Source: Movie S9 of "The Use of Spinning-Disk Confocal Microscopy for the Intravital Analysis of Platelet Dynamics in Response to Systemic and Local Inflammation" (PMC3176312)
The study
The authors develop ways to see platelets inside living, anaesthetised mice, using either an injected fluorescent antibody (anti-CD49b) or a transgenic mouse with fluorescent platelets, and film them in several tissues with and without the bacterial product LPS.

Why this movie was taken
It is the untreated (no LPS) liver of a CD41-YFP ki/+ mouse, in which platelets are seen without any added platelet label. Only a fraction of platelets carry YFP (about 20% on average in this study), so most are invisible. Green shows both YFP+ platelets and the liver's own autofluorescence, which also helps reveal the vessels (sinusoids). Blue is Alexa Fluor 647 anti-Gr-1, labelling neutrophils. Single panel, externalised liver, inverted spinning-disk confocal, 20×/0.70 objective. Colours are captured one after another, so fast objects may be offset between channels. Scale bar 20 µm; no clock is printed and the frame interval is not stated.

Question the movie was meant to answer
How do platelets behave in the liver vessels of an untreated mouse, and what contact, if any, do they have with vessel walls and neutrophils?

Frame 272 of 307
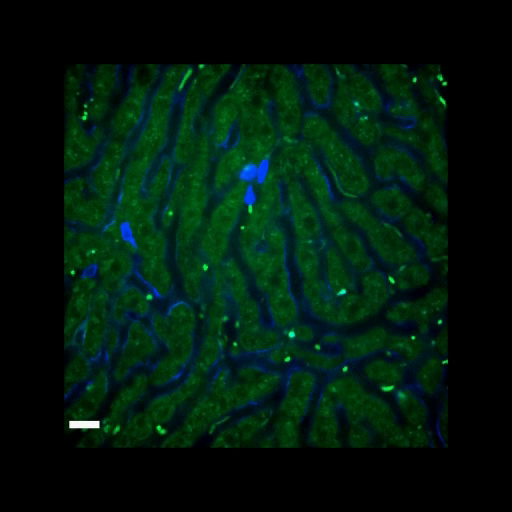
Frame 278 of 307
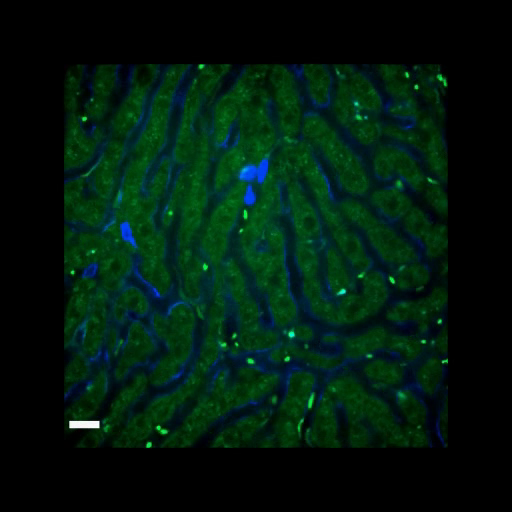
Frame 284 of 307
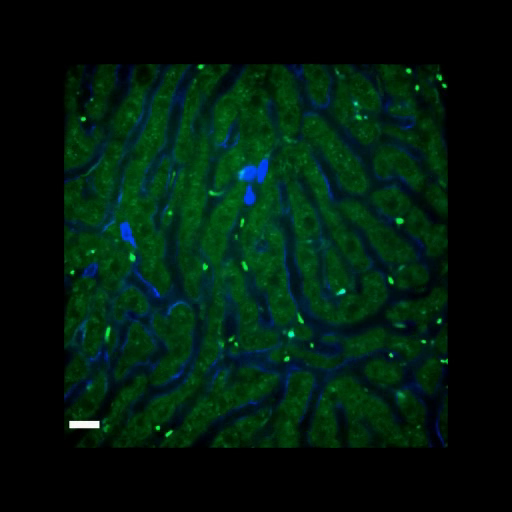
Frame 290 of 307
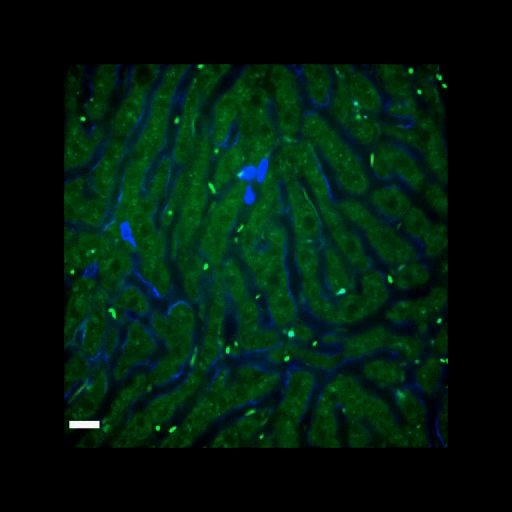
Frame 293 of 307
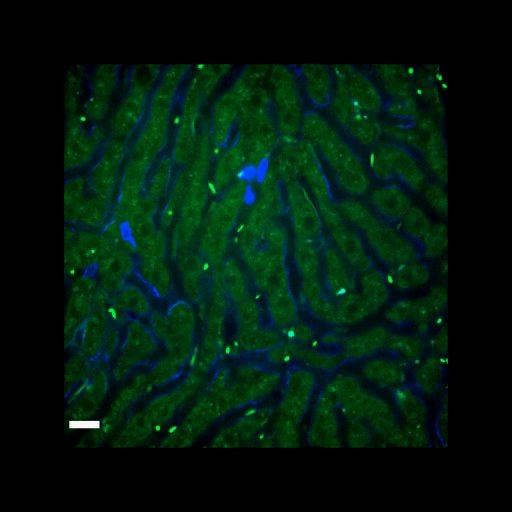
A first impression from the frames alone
Platelet transit downstream of the junction may slow only after the fourth neutrophil arrives. Seen: with only the pair lodged, thin streaks occur in these branches (below the rounded cell at 1-6, 218 and 244; in the adjoining branch at 23, 87 and 110). After the fourth cell appears at 266, compact or elongated YFP+ bodies step slowly away from the rounded cell (272-305), and the adjoining branch holds a short curved streak and then an elongated body (284-293). Inference: the rounded neutrophil alone may not throttle flow. Occupation of all three limbs of the junction could. This changes the summary's reading and works as a before/after test in one animal. Slow elongated bodies at 87 and a short streak at 296 weaken it, and few platelets are labelled.

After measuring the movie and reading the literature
Two platelets creep after a neutrophil lodges
In one untreated mouse liver, two labelled platelets crept slowly down one small vessel just after another neutrophil lodged at its junction, but this is a single episode, and the movie cannot show that the neutrophil slowed the blood.

The decisive tests cannot be run here: there is one neutrophil arrival, no departure, no plasma tracer and no Kupffer-cell label. The test the first reader proposed, streak length, came out against a difference.

A neutrophil wedged in a liver sinusoid might slow the blood. The idea was that slowing begins only when a fourth Gr-1+ cell joins a pair already lodged at a junction.

The event is real but short. Each image is held for about six encoded frames, so the movie has about 51 real images. The fourth cell is absent in one image and present in the next, frames 266-271, leaving six images. In the lower branch two YFP+ bodies then creep away, one by about 6 µm per image, the other by about 3.3 µm, as clean sloping lines in the kymograph. By a fixed rule, 0 of 10 earlier bodies in the first 60 px had a successor close ahead in the next image, against 8 of 9 detections afterwards; those nine are only two bodies in one episode.

Two parts of the description fail. Earlier bodies were not all thin streaks: 6 of 10 were already compact, and lengths do not differ detectably (p=0.18). The late bodies in the adjoining branch sit where a separate sinusoid meets it, so they need not have passed the junction.

The whole field did not slow. Object lengths and the rate of slow runs away from the junction (0.039 before, 0.042 after) are unchanged. Yet slow walkers do occur elsewhere, including one before the arrival, so they do not require a newly lodged neutrophil.

The cause is untested. Steady movement of two bodies together, with no fast streak crossing, favours slow flow. Unequal speeds, a start at the rounded neutrophil's edge, and no slow train beyond the Y-junction (0 of 5) fit tethering or rolling, which the authors describe as touch-down and release. Kupffer cells, which hold many platelets in control liver, are unlabelled. The new cell also occupies the left limb, not the branch that appears slow. Timing alone is worth roughly 1 in 10.

The paper, including its figures for this mouse line, does not describe the event. Its nearest statement is that after LPS, aggregates spanning neutrophils appear to reduce sinusoid flow; neutrophil stalling is established in brain capillaries. S2 and S10 gave no test. What is left is one suggestive episode of a known kind; many lodging and departure events with a plasma tracer would decide it.

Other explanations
1) Touch-down, rolling or tethering of A and B on endothelium, an unlabelled Kupffer cell, or after release from the rounded neutrophil (about 40%). For: the authors describe touch-down and quick release; Fig. 4C shows many control platelets on Kupffer cells; A starts at the neutrophil's edge; unequal steps; no slow train farther downstream. B is lost after image 49 and a longer body D appears about 40 px ahead at image 50, but D's signal is higher (about 3,200-3,500 vs 1,400-2,100), so it is not proven to be B. Against: A never pauses; two bodies slow together.
2) Natural intermittent flow in this branch coinciding with arrival (part of the 45%, about 20%). For: slow walks occur elsewhere. Against: none seen in this segment in 44 earlier images, which held only 10 bodies; field-wide slow-run rate unchanged.
3) The rounded cell alone, which moved down and became teardrop-shaped before arrival: untested.
4) Encoding: repeated frames exaggerate the slow phase, but A and B move between real images.
5) Drift: about 6 px over the whole movie, negligible.

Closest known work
Nearest opened: PMC3176312 (source; passages and figures opened): same setting; states qualitatively that neutrophil-spanning platelet aggregates reduce sinusoid flow after LPS. Left as new: a possible slowing in an untreated liver, without aggregates, timed to one neutrophil's arrival; n=1 and cause untested.
PMC8754422 (passages opened): review stating that leukocytes, chiefly adhering neutrophils, mediate brain capillary stalls and that anti-Ly6G quickly reduces them. Same kind; differs in organ, disease and readout.
PMC1550823 (passages opened): rat sepsis liver; platelet and leukocyte rolling/sticking and erythrocyte velocity, microperfusion falls. Population averages, not a single event.
PMC6508667 (NOT opened, not in the open collection): primary brain-capillary paper cited by that review.
PMC11526934 (search abstract only): says neutrophil tethering and rolling after stroke can independently reduce flow velocity.

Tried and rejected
Streak length as the before/after test: no difference (6 of 10 earlier bodies compact, p=0.18; by-eye version 7 of 11, p=0.23). First whole-field length count: edge-window bias and a duplicate image, replaced by a check. Blue change between images as a flow proxy rose in the lower branch (2.84 to 5.95) and less in the left (1.93 to 2.69), but platelets and compression leak into blue, so unused; taken literally it would point to more, not less, change. Integrated brightness for B becoming D: ambiguous. Slow walks in S2 and S10: at shuffled level. Extending the successor test downstream: no slow train. Absolute speed: interval not stated; typical exposures sum to 0.725 s, which would put A at no more than about 8 µm/s (inference).

